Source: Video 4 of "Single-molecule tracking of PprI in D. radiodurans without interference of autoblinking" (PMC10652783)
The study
The authors image single molecules of PprI, a DNA repair regulator, in living Deinococcus radiodurans, a radiation-resistant bacterium. Earlier work reported that unlabelled cells of this species show spontaneous fluorescent spots ("autoblinking"). The authors compare labelled and unlabelled cells in three imaging media: rich medium (TGY), phosphate buffer (PBS) and minimal medium (MM).

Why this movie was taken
It is the labelled strain in TGY. PprI is fused at its genomic locus to mMaple3, a photoconvertible fluorescent protein. Cells were grown in TGY and held on an agarose pad. Imaging conditions match those for wild type: pre-bleaching with strong 561 nm light (23.0 mW), then recording with low 405 nm activation and 561 nm excitation (2.7 mW), using near-TIRF (thin inclined) illumination. Single grey panel of fluorescence; brighter means more signal. A spot may be mMaple3 or autoblinking; colour does not separate them. 300 frames, 0.01746 s apart, about 5.2 s in all. Scale bar 5 µm.

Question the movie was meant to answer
What do the fluorescent spots and the background look like in PprI-mMaple3 cells in TGY: how bright are the spots, how long do they last, and where do they appear?

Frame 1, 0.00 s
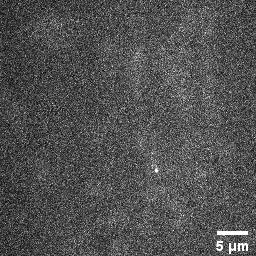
Deinococcus radiodurans, a coccus about 2 µm across that grows in pairs and fours (PMC6707255), holds PprI at levels set by its own genomic locus. In earlier work, PprI is a metalloprotease that cleaves the repressor DdrO after DNA damage, freeing repair genes for transcription. No damaging treatment is described here, so PprI is probably mostly in its resting state, diffusing in the cytoplasm or perhaps meeting DNA only briefly. Weak 405 nm light converts a few mMaple3 tags at a time, and each fluoresces under 561 nm until it goes dark or bleaches. Such events must be told from autoblinking, which earlier work traces to fluorophores, mostly from the medium, that bind for a moment to the cell wall (PMC6145920).

At the start nearly all emitters are dark, as expected after pre-bleaching with sparse activation. One compact, near-diffraction-limited spot stands well above background; it is either a PprI-mMaple3 molecule that moves little within one 17 ms exposure or an autoblinking emitter, and one frame cannot decide. Faint hazy patches several micrometres wide mark cells and clusters, glowing with residual autofluorescence, perhaps with some contribution from TGY components. In a single exposure their edges are too indistinct to assign the spot to envelope, cytoplasm or nucleoid. A fast-diffusing PprI would blur into this noise and could be missed.

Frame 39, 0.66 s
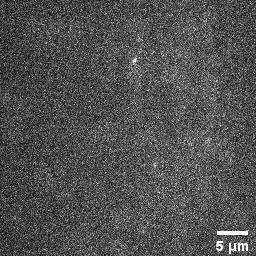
The long-lived emitter is held in place and does not diffuse freely: it stays lit and compact in every exposure from 0.00 to 0.65 s, wandering only about 0.1 µm, whereas free cytoplasmic PprI should cross a cell in that time. Averaged over this interval, the haze resolves into cells in pairs and fours with brighter rims and internal walls, and the emitter sits inside one such group, close to where its internal walls meet. It may be PprI-mMaple3 on a large structure or autoblinking on the wall; in earlier work about half of autoblinking molecules are nearly immobile and a few stay lit beyond 1 s (PMC6145920). In the next exposure, at 0.66 s, that site is dark and a dimmer spot lies 0.8 µm away, over the internal wall. The exact handover suggests one molecule that moved, but a second emitter could do the same.

Elsewhere, emitters last from one to a few exposures: one at 0.17–0.23 s, one in a stack of cells at 0.28–0.31 s, one at 0.33 s and two at 0.44–0.47 s. A slightly elongated one, lit in the same stack by 0.63–0.65 s, is still on now. Lifetimes therefore differ widely, while the haze stays steady.

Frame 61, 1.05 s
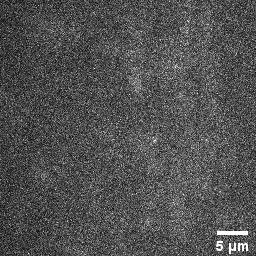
Most emitters in these cells glow for well under a tenth of a second and then go dark, close to the mean binding time of about 0.06 s reported for autoblinking molecules (PMC6145920) but also possible for a bleaching tag. Both emitters seen at 0.66 s are off by 0.70 s, and only weak or marginal spots follow until 0.89 s. Then the stack of cells lights within half a micrometre of its 0.66 s spot, bright and broad, and stays on to 0.94 s while shifting by up to about 0.7 µm along the internal wall. It is gone at 0.96 s. The gap favours a second emitter, although one molecule that moved while dark is possible; the breadth could come from motion during the exposure or from lying out of focus. A further spot, in another group of cells, is lit only at 0.89–0.91 s.

Another emitter stays at one site from 0.93 to about 1.01 s, beside the bright wall between two cells, and is barely detectable at 1.05 s. Such confinement fits wall-bound autoblinking or held PprI. Two weak spots in other groups of cells are seen at 1.05 s. The haze persists with little net change, so background emission is not bleaching quickly. Neither brightness nor lifetime yet separates mMaple3 from autoblinking.

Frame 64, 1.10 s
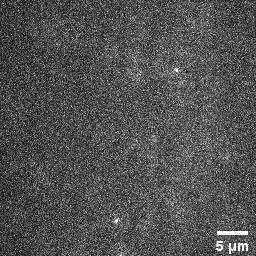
Two emitters become much brighter within a few exposures, each staying within a region smaller than a cell, as a confined or slowly moving molecule would. The first is one of the weak spots of 1.05 s. It stays weak and mobile through 1.08 s, wandering by about half a micrometre, then at 1.10 s is compact and bright about 0.7 µm away, next to the wall between two paired cells. A molecule slowing as it binds would look like this, whether PprI-mMaple3 or an autoblinking molecule on the wall; return to focus or a second emitter could also explain it. The second is absent at 1.07 s, dim at 1.08 s and sharp at 1.10 s, about 0.9 µm from where it began, so it too either moved or gave way to a neighbour.

The other weak emitter of 1.05 s is dark by 1.07 s, with a barely detectable signal at the same site at 1.10 s that may be reblinking. The confined emitter of 0.93–1.01 s is not lit. The haze shows no clear decay. Brightness therefore varies within one event, making it a poor marker of mMaple3 identity here.

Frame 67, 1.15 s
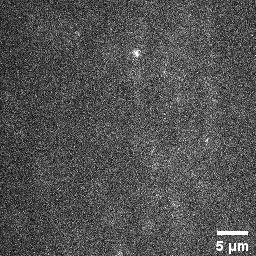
The brief, confined emission continues, with old emitters going dark as others switch on, as independent molecules would. Of the two bright emitters at 1.10 s, one keeps its site at 1.12 s, while the other dims and shifts by about 0.7 µm. Both are off by 1.13 s. The shift could mean PprI-mMaple3 leaving a binding site just before its tag went dark, or a molecule sliding along the wall, but overlap with a second emitter or noise could look the same.

An emitter that is dim at 1.12 s, bright and compact at 1.13 s and weaker at 1.15 s lies within about 0.4 µm of the one that faded near 1.01 s, beside the wall between two cells. This return suggests one confined source, either a held PprI-mMaple3 molecule reblinking or a place on the wall that binds fluorophores repeatedly.

At 1.15 s the strongest emitter of the interval appears within one exposure on the internal wall of the stacked cells, within half a micrometre of the 0.89–0.94 s emitter and close to the spot of 0.28–0.31 s. That wall is becoming a recurrent site, as reported for autoblinking, which concentrates on septa (PMC6145920). The breadth of this event also allows defocus, movement or several molecules together, so mMaple3 is not excluded.

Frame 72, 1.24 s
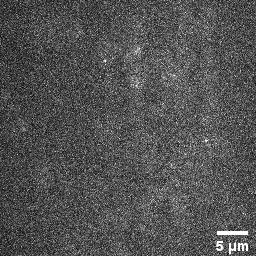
Two emitters keep their sites over several exposures, while the strongest lasts only one. The compact emitter that was already on at 1.15 s, probably the one that began at 1.12 s, stays within about 0.2 to 0.3 µm through 1.24 s. Free cytoplasmic protein should spread farther in that time, so it is probably PprI-mMaple3 held on the nucleoid or another large structure, or fixed autoblinking. A second emitter keeps its site from 1.17 to 1.22 s, nearly vanishes at 1.19 s and recovers, which fits blinking by one source, then is no longer distinct at 1.24 s.

The brightest emitter of 1.15 s is dark by 1.17 s, so high brightness does not predict long life. Near its site, a compact spot at 1.22 s gives way to a diffuse patch at 1.24 s. Another patch about 5 µm away also strengthens. Such blur could be fast-moving PprI-mMaple3 within a cell, out-of-focus emission or fluctuating background. A further emitter, faint at 1.22 s, sharpens in place by 1.24 s.

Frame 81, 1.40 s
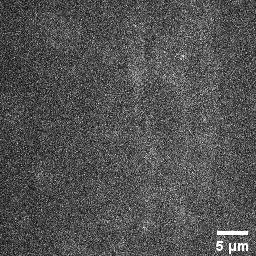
Emission stays asynchronous, and the emitters separate into confined and blurred ones. One of the two compact emitters at 1.24 s holds its site through 1.29 s, wandering only about 0.4 µm, then is dark by 1.33 s. Lit for about 0.17 s beside the wall between two cells, it fits a tethered PprI-mMaple3 molecule or wall-bound autoblinking better than free diffusion. The other is off by 1.26 s. Two more at 1.33 s are gone by 1.34 s.

At 1.31 s a spot flashes for one exposure, and at 1.36 s a bright patch over 1 µm wide appears about 0.6 µm away, again for one exposure. A mobile PprI-mMaple3 molecule filling part of a cell during the exposure could do this, as could defocused emission or two emitters. Another site is faintly lit from about 1.34 s and clearest at 1.40 s, suggesting one fixed, fluctuating source.

Of the two diffuse patches at 1.24 s, one is gone by 1.26 s. The other stays above its cell's usual glow until about 1.38 s, spread over much of that cell, then falls back by 1.40 s. It is therefore a passing event of about 0.14 s on top of steady background, perhaps a mobile PprI-mMaple3 molecule roaming one cell, or an emitter out of focus.

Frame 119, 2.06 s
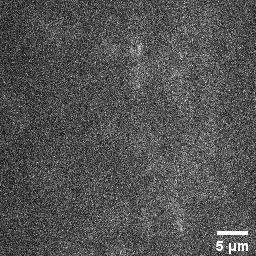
Emission recurs inside the same cells, so some sites are re-lit while most emitters still go dark quickly. From 1.43 to 1.52 s a strong emitter lights inside the cell that was diffusely raised until 1.38 s. It stays within about half a micrometre, and its core is broad with a halo, as expected from a PprI-mMaple3 molecule moving within the cell or lying out of focus, or from several emitters overlapping. By 1.54 s it is dark but the haze remains, so the haze is mainly cellular background. A second broad, bright event flares in the same stack of cells at 1.87 s, for about one exposure.

About 5 µm away, in the neighbouring cells of the stack, a small spot at 1.73 s is followed by another at 1.89–1.90 s and by a broader, brighter patch at 2.04–2.06 s, all within about half a micrometre. One blinking source, perhaps wall-bound autoblinking, could do this, as could several PprI-mMaple3 molecules activated in one cell. The 1.40 s site is faintly lit again from 1.80 to 1.83 s, within about half a micrometre. Other groups of cells show single-exposure spots, for example at 1.71, 1.78 and 1.85 s. Recurrence alone does not identify mMaple3.

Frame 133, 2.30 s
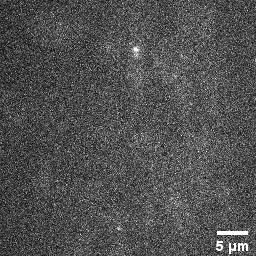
One region of a stack of cells is re-lit repeatedly. The broad patch of 2.06 s fades into haze by 2.10 s, a weak spot lies about 1.5 µm away along the same internal wall at 2.13–2.15 s, and nothing distinct remains at 2.18 s. A compact emitter appears at 2.22 s near one flank of the cell, is already bright at 2.23 s, moves about 0.8 µm inward by 2.27 s and then stays at the end of the internal wall through 2.30 s, about 0.7 µm from the 2.06 s patch. A molecule that moves and is then caught would look like this, either PprI-mMaple3 or an autoblinking molecule settling on the septum; two emitters lit in succession are also possible. At 2.30 s a dimmer tail extends from the core along the wall toward the 2.15 s site, so movement during the exposure or a second nearby emitter is possible.

Elsewhere, a faint elongated signal already present at 2.06 s resolves into two spots over 1 µm apart at 2.10 s, and only one recurs weakly until 2.15 s. One compact, bright spot is seen only at 2.08 s, another only at 2.22 s, and another is newly lit at 2.30 s. The haze persists, so the cells' background emission has not bleached away. Clustering of events in one place still does not distinguish the tag from autoblinking.

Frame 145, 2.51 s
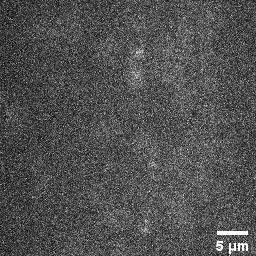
The recurrent emitter of the last note stays confined, then goes dark abruptly. It splits at 2.34 s into a main and a weaker lobe about 1 µm apart along the internal wall, dips to almost nothing at 2.36 s, and is bright and compact again from 2.37 to 2.44 s, wandering by less than half a micrometre. A PprI-mMaple3 molecule tethered to a slow structure could behave this way, as could autoblinking bound to the wall; the two lobes keep a second emitter or brief movement possible. At 2.44 s it is at its brightest, and one exposure later, at 2.46 s, it has lost most of its signal. Such a step fits a single molecule bleaching, going dark or leaving within 17 ms better than gradual loosening. A weak, broad signal lingers about half a micrometre away at 2.48 and 2.51 s, from a dimmer neighbour or a molecule now moving.

About 3.5 µm away, the next cell of the stack brightens modestly at 2.51 s over more than 1 µm, perhaps from a mobile or defocused molecule. Elsewhere, the spot newly lit at 2.30 s is off by 2.32 s, a neighbouring pair of cells holds a compact spot from 2.32 to 2.37 s, and another spot is distinct only at 2.48 s, so short events still dominate.

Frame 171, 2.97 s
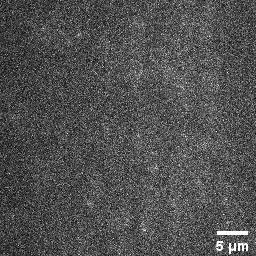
A burst of short, bright emission opens this interval and is followed by a quieter stretch. At 2.53 s a spot flares in the stacked cells, about 1.5 µm along the internal wall from the emitter lost at 2.46 s. One exposure later, at 2.55 s, the most intense compact spot so far lights at the rim of another cell, and it too lasts a single exposure. Further spots follow in that second cell at 2.57 and 2.62 s, at sites up to about 3 µm apart, more than one fixed source would explain. Another one-exposure spot appears at 2.65 s in a different group. Great brightness thus goes with very short life, as expected if a molecule binds the wall briefly or a tag bleaches at once.

From about 2.7 s emission is mostly weak. A spot keeps nearly the same site from 2.74 to 2.83 s, suggesting confinement. At 2.88–2.92 s a faint elongated brightening crosses the stack; it barely exceeds noise, so little can be read from it. The second cell is lit again at 2.88–2.90 s. The cells' background glow has not fallen, and sparse switching would produce such gaps, so this lull probably reflects chance and not an exhausted pool of emitters.

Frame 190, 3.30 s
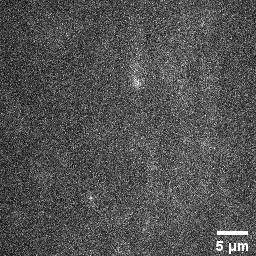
One emitter stays anchored for about 0.28 s while others in the population switch briefly. It lies about 0.9 µm from a weak spot at 2.97 s, which may be a separate source. From 3.02 to 3.30 s it keeps its site to within roughly 0.2 µm, inside the outline of one cell of a pair, although it dips at 3.07 s, is brightest at 3.21 to 3.25 s, then dims. Free protein would probably explore a cell-sized distance in that time, so this is either PprI-mMaple3 bound to a slow structure, perhaps the nucleoid, or autoblinking on the wall, whose near face against the coverslip would also project inside the outline. The flicker suits either.

About 11 µm away, an equally compact emitter on the rim of another pair is distinct only at 3.20 s, so sharp focus does not predict long life. In the stacked cells, a broad signal rises at 3.30 s near the outer edge of the end cell, with only noise-level change there at 3.20 and 3.25 s. A mobile molecule, two emitters or defocused autoblinking could produce it. This renewed activity supports reading the earlier lull as chance.

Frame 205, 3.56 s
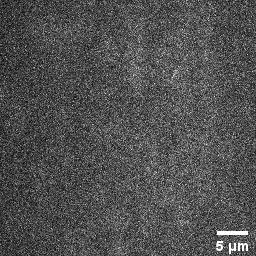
The anchored emitter of the last note holds its site until 3.51 s, compact and strong to 3.49 s, then is dark at 3.53 s. It therefore lasted about 0.5 s, flicker included, within roughly 0.3 µm. This strengthens the case for tight confinement: PprI-mMaple3 on a slow structure, or autoblinking bound to the wall, where nearly immobile molecules are known (PMC6145920). Loss without a drift phase fits bleaching or a dark state, although fast release would also erase the spot.

In the stacked cells, the broad signal of 3.30 s is gone by 3.33 s. The same cell is modestly brighter over much of its width at 3.47–3.49 s, then at 3.51 and 3.53 s a bright spot over 1 µm wide stands about 0.4 µm from the 3.30 s site, at the outer edge of that cell. It is the strongest broad event so far and is gone by 3.54 s. A molecule roaming the cell and then caught at its edge would give this order, but so would a recurrent wall site beside a mobile or defocused PprI-mMaple3, or overlapping emitters. Other emitters remain brief: one is distinct only at 3.39 s, another from 3.40 to 3.44 s beside a wall between cells that was lit before 1.3 s, and a faint elongated one is seen at 3.56 s.

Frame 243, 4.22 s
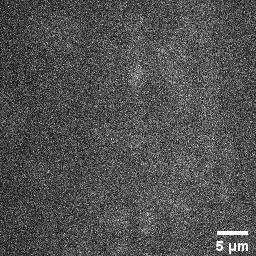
The internal wall of the stacked cells flares again and gives the strongest emission of this interval. At 4.05 s a bright, broad spot lights there for one exposure, and at 4.09–4.10 s another appears over 1 µm further along the same wall, fading by 4.12–4.14 s. Events near this wall were also seen around 0.3, 0.9, 1.15, 2.2–2.4 and 2.53 s. Earlier work finds autoblinking concentrated on septa (PMC6145920), which would explain so many returns, although PprI-mMaple3 moving along or beside the wall is not excluded.

Another cell, also bright along its walls, is re-lit at two sites about 1.3 µm apart. One is lit at 3.89 s and again weakly from about 4.2 s, within about 0.7 µm; the other comes on from 3.98 to 4.10 s, brightest at 4.03 s. Two confined sources explain this better than one.

The faint elongated emitter of 3.56 s may not have been brief: a compact, brighter spot lies about half a micrometre away from 3.65 to 3.70 s, at the wall between two paired cells that was lit at 1.10 s. Another bright spot is seen only at 3.67 s. Since these events occupy separate cells and walls, they are separate emitters, because cell boundaries would normally confine PprI.

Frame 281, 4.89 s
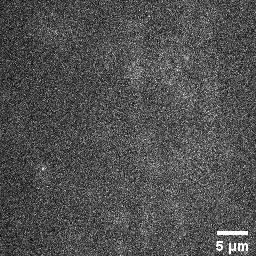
A new emitter behaves as an anchored molecule and then seems to loosen just before it is lost. It switches on at about 4.26 s and stays compact until 4.73 s, flickering but always within about 0.2 µm. Such tight confinement over nearly 0.5 s suggests PprI-mMaple3 on a slow structure, possibly the nucleoid, or autoblinking on the wall; the site lies inside a cell's outline, not clearly on its rim. At 4.75 s it goes dark for one exposure. At 4.77 s a compact spot is back about half a micrometre away, and from 4.78 to 4.82 s the signal is weak, over 1 µm wide and changes place in each exposure before it is lost by 4.84 s. Release followed by bleaching would fit, as would a second emitter nearby; unlike the emitter lost at 3.53 s, this one shows a possible loosening phase.

In the repeatedly re-lit cell, one of the sites recurs weakly at the same place from 4.24 to 4.78 s, which supports a fixed, fluctuating source. Another emitter holds its place from 4.75 to 4.82 s. A compact emitter newly lit by 4.85–4.89 s lies within a cell pair. The cells' glow persists, so background and fresh emission continue almost to the end.

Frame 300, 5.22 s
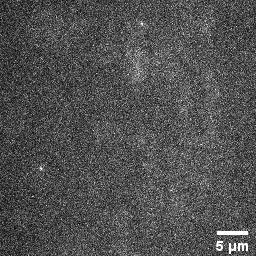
The cells end the recording as they began, with a few anchored emitters among sparse, brief ones. The emitter newly lit at 4.89 s stays on to 5.22 s inside one cell of a pair. It shifts by about half a micrometre between 4.92 and 4.99 s, then holds within about 0.3 µm. It dims repeatedly between 4.98 and 5.13 s and is compact and bright again by 5.17 s. A short step followed by a stay favours slow, confined motion, either PprI-mMaple3 on a flexible structure, perhaps the nucleoid, or autoblinking sliding along the wall, as about half of such molecules do (PMC6145920). The dim phases could be blinking or brief focus changes, so dimming or broadening alone need not mean release, which weakens that reading of the emitter lost by 4.84 s.

A second site flares at 4.91 s and again at 4.99 s, and is dark by 5.06 s. A very bright spot lights at 4.92 s in another cell and fades by 4.96 s. A further emitter, weak at 5.17 s, is compact and bright at 5.20–5.22 s. Activation or autoblinking therefore continues to the end, over a persistent background. Brightness, lifetime and position overlap too much here to identify individual mMaple3 molecules.

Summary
PprI, known from other work to cleave the repressor DdrO after DNA damage, is followed here in cells given no described damaging treatment. Sparse 405 nm conversion should light a few mMaple3 tags at a time, on top of autoblinking, which earlier work traces to fluorophores, mostly from the medium, binding briefly to the cell wall (PMC6145920). Throughout the 5.2 s, emitters switch on asynchronously; about three quarters are seen in a single exposure, and most go dark within 0.1 s.

A minority stay confined: one at 0.00–0.65 s, one at 1.12–1.29 s, one at 2.22–2.44 s, one at 3.02–3.51 s, one at 4.26–4.77 s and one from 4.85 s to the end. Free protein would wander farther, so these are either PprI-mMaple3 held on a slow structure or wall-bound autoblinking, of which about half is nearly immobile in earlier work. Other emitters are broad, as at 1.15, 1.36, 1.87 and 3.53 s, which allows fast motion, defocus or overlap. The mean cell glow above background does not fall, and events continue to the end, so neither emission nor background is exhausted.

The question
Partly answered. Spots range from barely above background to strong (1.10, 2.44 and 2.55 s), and brightness varies within single events. Most last one to a few 17 ms exposures; the longest span about 0.2–0.65 s, sometimes with flicker. Usually none to two are clearly lit at once. The background is dim, patchy and steady. Averaged over time it resolves into cells in pairs and fours with bright rims and septa. Nearly all spots fall on cells, and they favour these walls: about two thirds lie in the brightest third of the local wall pattern. Several of the longest lie inside the outline, but in thin inclined illumination the wall against the coverslip would project there too. Unlabelled cells in TGY, in the companion movie, show the same brief spots on the same kind of walls. Labelled cells show about 2.6 times more events per cell area, and six lasting ten exposures or more against none, although the control has fewer cells and one field. The tag therefore probably adds events, but no single spot can be assigned to mMaple3.

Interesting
1. The internal wall of one stack of cells, about 2.5 µm long, flares in about nine bouts (0.28, 0.63, 0.89–0.94, 1.15, 2.22–2.44, 2.53, 4.05 and 4.09 s). Recurrence there is well supported; septal autoblinking is the likelier cause, since earlier work finds it enriched on septa, but PprI near a division site is possible. Test: map events on septa and rims in both strains, with a membrane stain.

2. Long, compact events occur in the labelled field only. They could be PprI-mMaple3 held on a slow structure, or rare long-lived autoblinking, which is known to exceed 1 s at times. Low to moderate confidence. Test: more control fields, and the 405 nm dependence of long events, since autoblinking does not respond to 405 nm light.

3. Confined emitters end in different ways: two vanish within an exposure or two (2.46 and 3.53 s), while another is displaced and smeared for about 0.07 s first (4.77–4.82 s). The latter could mean release from a binding site, but a second emitter is not excluded. Low confidence. Test: tracking with a brighter, longer-lived tag, before and after DNA damage, with PprI mutants that cannot bind single-stranded DNA, which activates it (PMC10904395).

